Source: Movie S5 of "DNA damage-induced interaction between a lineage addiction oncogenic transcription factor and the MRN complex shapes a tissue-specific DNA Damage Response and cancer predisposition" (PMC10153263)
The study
The authors use a laser to damage DNA in a strictly defined area of the nucleus of living cultured human cells, film fluorescently tagged proteins, and test how MITF, a transcription factor of the melanocyte lineage, behaves and what it does in the DNA damage response.

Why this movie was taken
It is part of a set testing DNA damage response enzymes with inhibitors. The cells are 501mel human melanoma cells stably expressing GFP-MITF (green), imaged by live confocal microscopy. Cells were pre-sensitised with Hoechst and micro-irradiated (LMI) along a line with a 750 nm near-infrared laser; the line is not marked in the frames shown. Four panels, left to right: DMSO (control), KU55933 (ATM inhibitor), VE821 and VE822 (both ATR inhibitors). The printed clock gives time relative to LMI, from -00:15 to 01:00, read as min:s; 16 frames, so about 5 s apart if evenly spaced. No scale is given.

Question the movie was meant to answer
How is GFP-MITF distributed in the nucleus before and after laser damage, and does inhibiting ATM or ATR make any difference?

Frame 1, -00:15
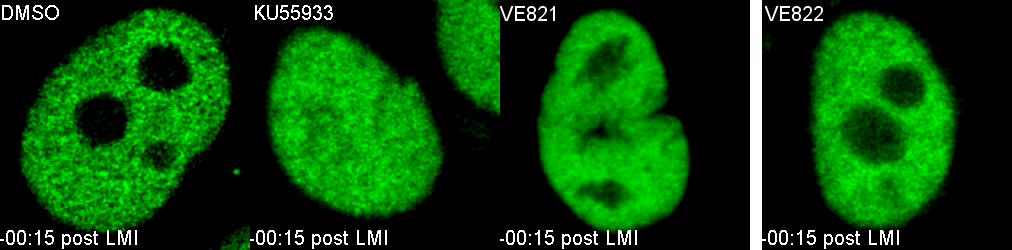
Each panel centres on the nucleus of a living melanoma cell, and the GFP signal reports where tagged MITF sits. MITF is a basic helix-loop-helix leucine zipper factor that dimerises, binds E-box and M-box DNA, and drives melanocyte-lineage genes; transcription factors like this usually exchange between chromatin and the free nucleoplasmic pool within seconds. The laser, acting on Hoechst-loaded DNA, should create a stripe of mixed lesions. From other work, ATM responds mainly to double-strand breaks and ATR to RPA-coated single-stranded DNA. Blocking each kinase asks whether its signalling controls where MITF goes after damage.

At 15 s before irradiation, the cells are in their baseline state. GFP-MITF fills the nucleoplasm while the cytoplasm is almost dark, so the protein is efficiently retained in the nucleus. It is depleted from the rounded or irregular compartments in the DMSO, VE821 and VE822 nuclei, almost certainly nucleoli; the KU55933 nucleus shows none clearly, probably because of the focal plane. No stripe of enrichment or loss is present, and neither inhibitor class has visibly displaced MITF from the nucleus. The grainier DMSO signal may reflect lower expression or detector noise, and the VE821 nucleus's deep cleft is probably ordinary tumour-cell variation, so each cell is best compared with itself.

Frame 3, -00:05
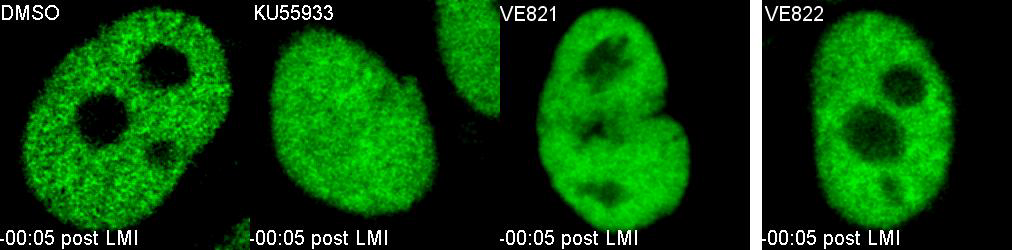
GFP-MITF remains at steady state in all four nuclei up to 5 s before irradiation. Its signal still fills the nucleoplasm and avoids the nucleoli, with no lasting stripe, focus or leak into the cytoplasm, and the fine texture reshuffles from scan to scan as noise would. A static pattern does not mean static molecules: MITF dimers are probably binding and leaving chromatin throughout, with the two balanced so that the average distribution holds.

The small changes look mechanical. The KU55933-treated nucleus shifts and narrows slightly along one side, and a small MITF-poor compartment, probably another nucleolus, becomes clearer in the VE822-treated nucleus, as expected if the nucleus moves a little relative to the focal plane.

Hoechst loading and the imaging scans have not produced local redistribution or obvious bleaching over these 10 s. A stripe appearing after irradiation could therefore be attributed to the laser, though that could include bleaching as well as MITF movement.

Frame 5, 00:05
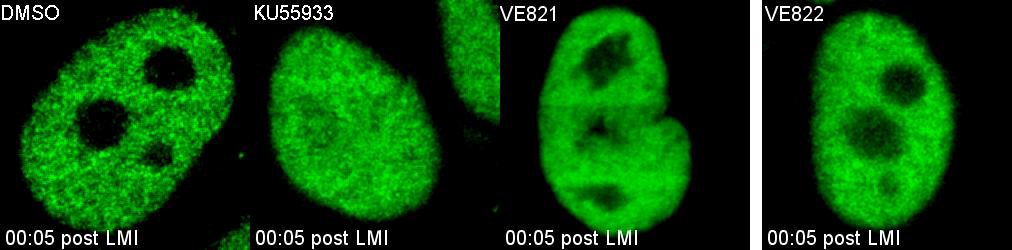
GFP-MITF is starting to gather along narrow, straight lines within 5 s of irradiation. The VE821-treated nucleus shows it best: one line crosses between the upper nucleolus and the cleft, a second runs above the lower nucleolus, and both are about 13% richer in MITF relative to the rest of the nucleoplasm than before; neither was there at time zero. Nothing in chromatin is that straight, so these are probably two laser tracks. The zone level with the cleft looks dim mainly because the line beside it has brightened and the rest of the nucleoplasm has lost a little signal.

The KU55933-treated nucleus gains about 10% along two parallel lines, one above a faint dim patch that may be a nucleolus entering focus. In DMSO the gain is 7 to 9%, and in VE822 only the lower line has risen, so both are still close to scan noise.

A gain within one scan is far too fast for synthesis. Free MITF is probably being caught, directly or through early factors: MITF co-purifies with Ku70, Ku80 and DNA-PKcs in 501mel cells (PMC4407272), and PARP activity drives rapid TRF2 recruitment to near-infrared laser damage (PMC4756852).

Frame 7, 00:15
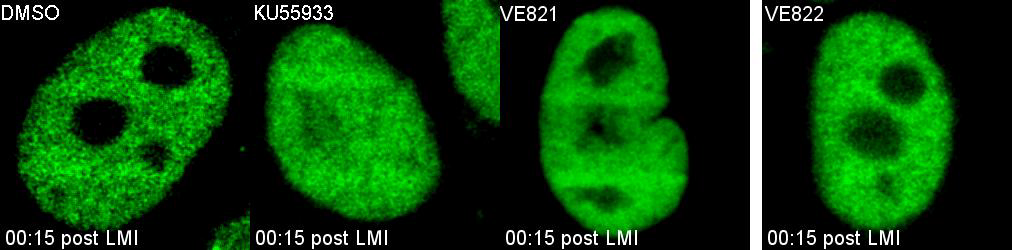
GFP-MITF is now gathering along two parallel lines in the control as well as the inhibitor-treated nuclei, which suggests that damaged chromatin retains it. By 15 s, MITF in the DMSO nucleus is about 15% enriched along a line between its two large nucleoli and about 27% along another below the small nucleolus; the coarse grain makes these hard to see by eye. The KU55933-treated nucleus gains 16 to 18% on both its lines, and the VE821-treated nucleus 14 and 21%. The VE822-treated nucleus gains least, 8 to 11%, and may be slower.

Signal on most lines is higher than it was before irradiation, while the nucleoplasm between them is the same or dimmer, so bleaching alone cannot explain it. In the VE821 nucleus the upper line only holds its starting level as its surroundings dim. Mobile MITF is probably moving from the free pool onto damaged chromatin, through binding that outlasts its normal exchange.

If the inhibitors are active, neither ATM nor ATR activity is essential for this early accumulation. The dim patch in the KU55933 nucleus deepens, probably a nucleolus coming into focus.

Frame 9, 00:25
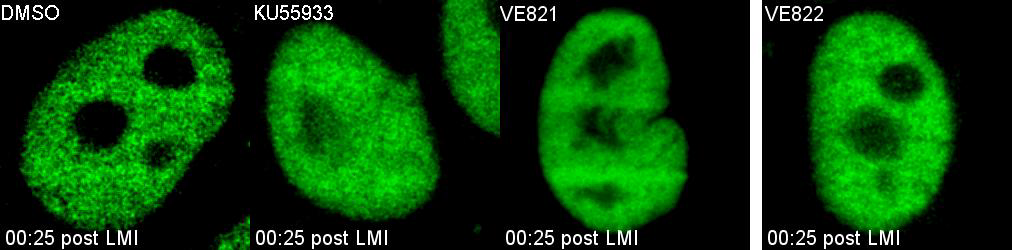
GFP-MITF stays concentrated on both damage lines in the VE821-treated nucleus, with enrichment near 13% on the upper line and 22% on the lower. The lower line has broadened by roughly a third since 15 s, which could be MITF spreading with relaxing chromatin or a slight focal shift. Arrival and release are probably close to balance there, although trapping of a less mobile fraction would look similar.

The other nuclei keep pace. The DMSO nucleus holds about 20% enrichment on each line and the KU55933-treated nucleus 18 to 19%; its upper line looks softer because the band is broader, while MITF has not left. In the VE822-treated nucleus the lines are still filling, at 11 to 18%, so retention there builds more slowly, perhaps from a lower damage dose.

Lines in every nucleus argue for a shared response to the laser. The rounded patch in the KU55933 nucleus has dropped to about half the surrounding signal and lies between its lines, so it is probably a nucleolus entering focus and not MITF displaced from damage.

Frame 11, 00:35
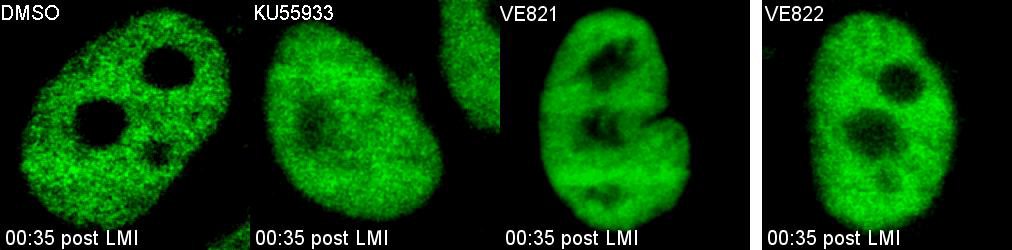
GFP-MITF is still building up on most damage lines at 35 s. Enrichment reaches about 22 and 34% in the DMSO nucleus, 26 and 19% in the KU55933-treated nucleus and 15 and 25% in the VE821-treated nucleus. The VE822-treated nucleus has caught up, at 21 and 30%, with one line between its two large nucleoli and the other near the far pole, below the small nucleolus.

A freely diffusing surplus would probably have mixed away by now, so MITF is either repeatedly rebinding damaged chromatin or held there stably; imaging alone cannot separate the two. The nucleoplasm off the lines has lost roughly 4 to 15% of its starting signal, which fits MITF being drawn onto the damage together with some imaging bleaching.

The lines stop at the MITF-poor nucleoli, and the same zones were not enriched before irradiation, so nucleoplasm squeezed between nucleoli does not explain them. Retention in the control and under both kinds of inhibitor means that neither ATM nor ATR activity, if truly blocked, is required for it. The cleft of the VE821 nucleus opens slightly, probably through nuclear deformation or a focal shift.

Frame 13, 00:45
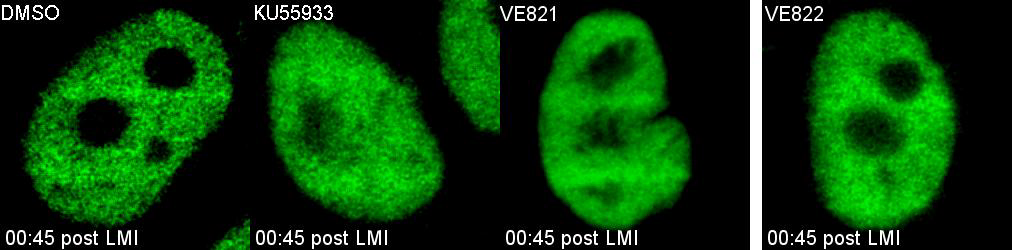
GFP-MITF remains enriched on the damage lines of all four nuclei at 45 s, so what it binds there is still available. The gain over the rest of the nucleoplasm is about 27 to 29% in DMSO, 24 to 27% with KU55933, 22 to 23% with VE821 and 25 to 33% with VE822. MITF has probably reached a near-steady exchange between the lines and the free pool in the DMSO and VE821 nuclei, where the lower lines no longer rise.

The lower line in the VE821-treated nucleus looks softer at 45 s, but its enrichment has scarcely changed: the band is wide and its brightest part lies nearer the middle of the nucleus than at first. Spreading of loosened chromatin could do this, as could slight tilting or movement out of focus; the scan gives no sign of net release.

The KU55933-treated nucleus keeps both lines, with the upper one broad and diffuse. The similarity of the control and treated nuclei gives no sign that blocking ATM or ATR prevents MITF retention over this interval, though one cell each cannot reveal modest differences.

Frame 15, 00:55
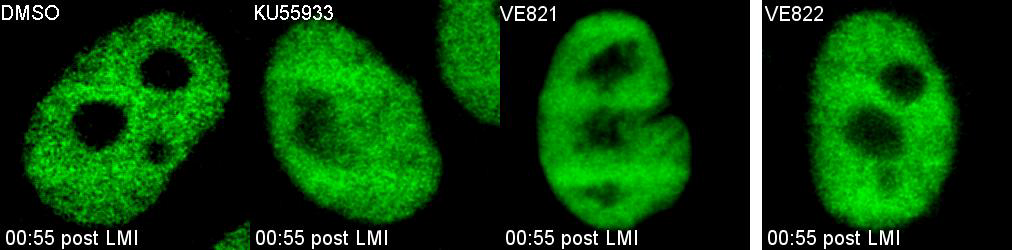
GFP-MITF keeps its enrichment along both damage lines in each nucleus, so binding and release there are probably near balance almost a minute after damage. In the VE821-treated nucleus both lines are about 25% richer than the rest of the nucleoplasm relative to the start, and the lower one still spans the nucleus above the lower nucleolus. Repeated rebinding of exchanging MITF would explain lines that last while staying only modestly brighter than their surroundings.

In the DMSO nucleus, the brighter MITF between the two large nucleoli is one of the lines, about 30% enriched, and the second, below the small nucleolus, holds at about 27%. The KU55933-treated nucleus carries 32 to 33% on its lines, still edging up. In the VE822-treated nucleus the line near the pole reaches about 37%, while the other varies around 20% beside the nucleoli and is the least certain of the set.

MITF retention therefore persists with ATM or ATR inhibited as it does in the control. The nucleolus-like patch in the KU55933 nucleus is now about a third as bright as the nucleoplasm, and slight changes in nucleolar outline elsewhere probably reflect nuclear or focal movement.

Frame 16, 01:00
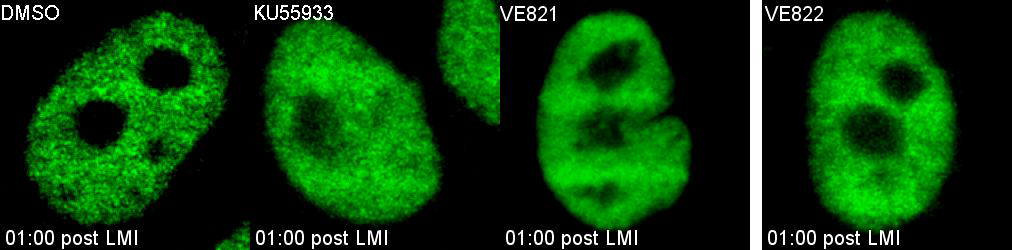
GFP-MITF ends the minute redistributed: still nuclear and kept out of nucleoli, but concentrated along two straight lines in every irradiated nucleus. At 60 s the lines are 25 to 29% enriched in DMSO, 30 to 34% with KU55933, 23 to 30% with VE821 and about 23 and 44% with VE822, relative to the rest of each nucleoplasm before damage. The VE821 lower line looks softer to the eye, but its enrichment is held within scan-to-scan variation.

Fast gain followed by a plateau or slow climb fits capture of mobile MITF by sites on damaged chromatin that remain open throughout the minute. No line shows clear decay, so the end of this retention lies outside the recording.

MITF recruitment in the control and under ATM or ATR inhibition suggests that neither kinase's activity is essential for it, assuming that the drugs worked. The slower start in VE822 is not shared by VE821, which also targets ATR, so it probably reflects dose, focus or cell variation. One cell per condition without a damage marker cannot exclude partial or later effects.

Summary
GFP-MITF is a nuclear transcription factor that, from other work, probably exchanges rapidly between chromatin and the free nucleoplasmic pool. At -00:15 and -00:05 it fills the nucleoplasm of all four melanoma nuclei, avoids the nucleoli where these are visible, and forms no stripe. From 00:05 it gathers along two straight, parallel lines per nucleus, probably the laser tracks. The lines are clearest in the VE821-treated nucleus, present in the DMSO and KU55933 nuclei, and slower to appear in the VE822 nucleus. By 00:25 MITF on the lines is about 11 to 22% enriched over the rest of the nucleoplasm relative to its starting distribution, and by 01:00 about 23 to 44%, with no clear decay. Nucleoplasm off the lines loses 12 to 17%, through redistribution and some imaging bleaching. MITF stays nuclear and largely outside nucleoli. Capture of mobile MITF by damaged chromatin, with repeated rebinding, is the likeliest explanation.

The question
MITF is evenly nucleoplasmic and nucleolus-poor before damage (-00:15). It becomes modestly but persistently enriched on the damage lines within 5 to 15 s, in the control as well as the treated nuclei (00:05, 00:25, 00:45, 01:00). Neither the ATM inhibitor KU55933 nor the ATR inhibitors VE821 and VE822 abolishes this, so neither kinase's activity appears essential, if the drugs were active. Slower filling in VE822 is not reproduced by VE821 and cannot be assigned to ATR. With one nucleus per condition, no damage marker and only a minute of imaging, the movie cannot exclude partial or later effects.

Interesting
First, MITF reaches damage in seconds without any visible need for ATM or ATR. Another DNA-binding protein, TRF2, is recruited rapidly to near-infrared laser damage through PARP, with little effect of ATM and DNA-PK inhibitors (PMC4756852), and MITF co-purifies with Ku and DNA-PKcs in 501mel cells (PMC4407272). In the authors' companion recordings, a nucleus with the DNA-PK inhibitor NU7441 shows little line enrichment and one with olaparib a weaker, later line. PARP or DNA-PK input is therefore a reasonable guess, with low confidence from single cells. Line profiles from many cells, with drug activity confirmed, would test it.

Second, the enrichment is modest and long-lasting, whereas GFP-MRE11 in a companion movie forms a line about twice as bright as before. Most MITF probably stays in the free or normally bound pool. FRAP on and off the line would separate rebinding from stable trapping.

Third, the KU55933 nucleus develops an MITF-poor compartment between its lines, faint at 00:05 and falling to about 30% of the nucleoplasm by 01:00. A nucleolus drifting into focus is likeliest; nucleolar remodelling is a guess. Z-stacks with a nucleolar marker and unirradiated, inhibitor-treated controls would distinguish these.

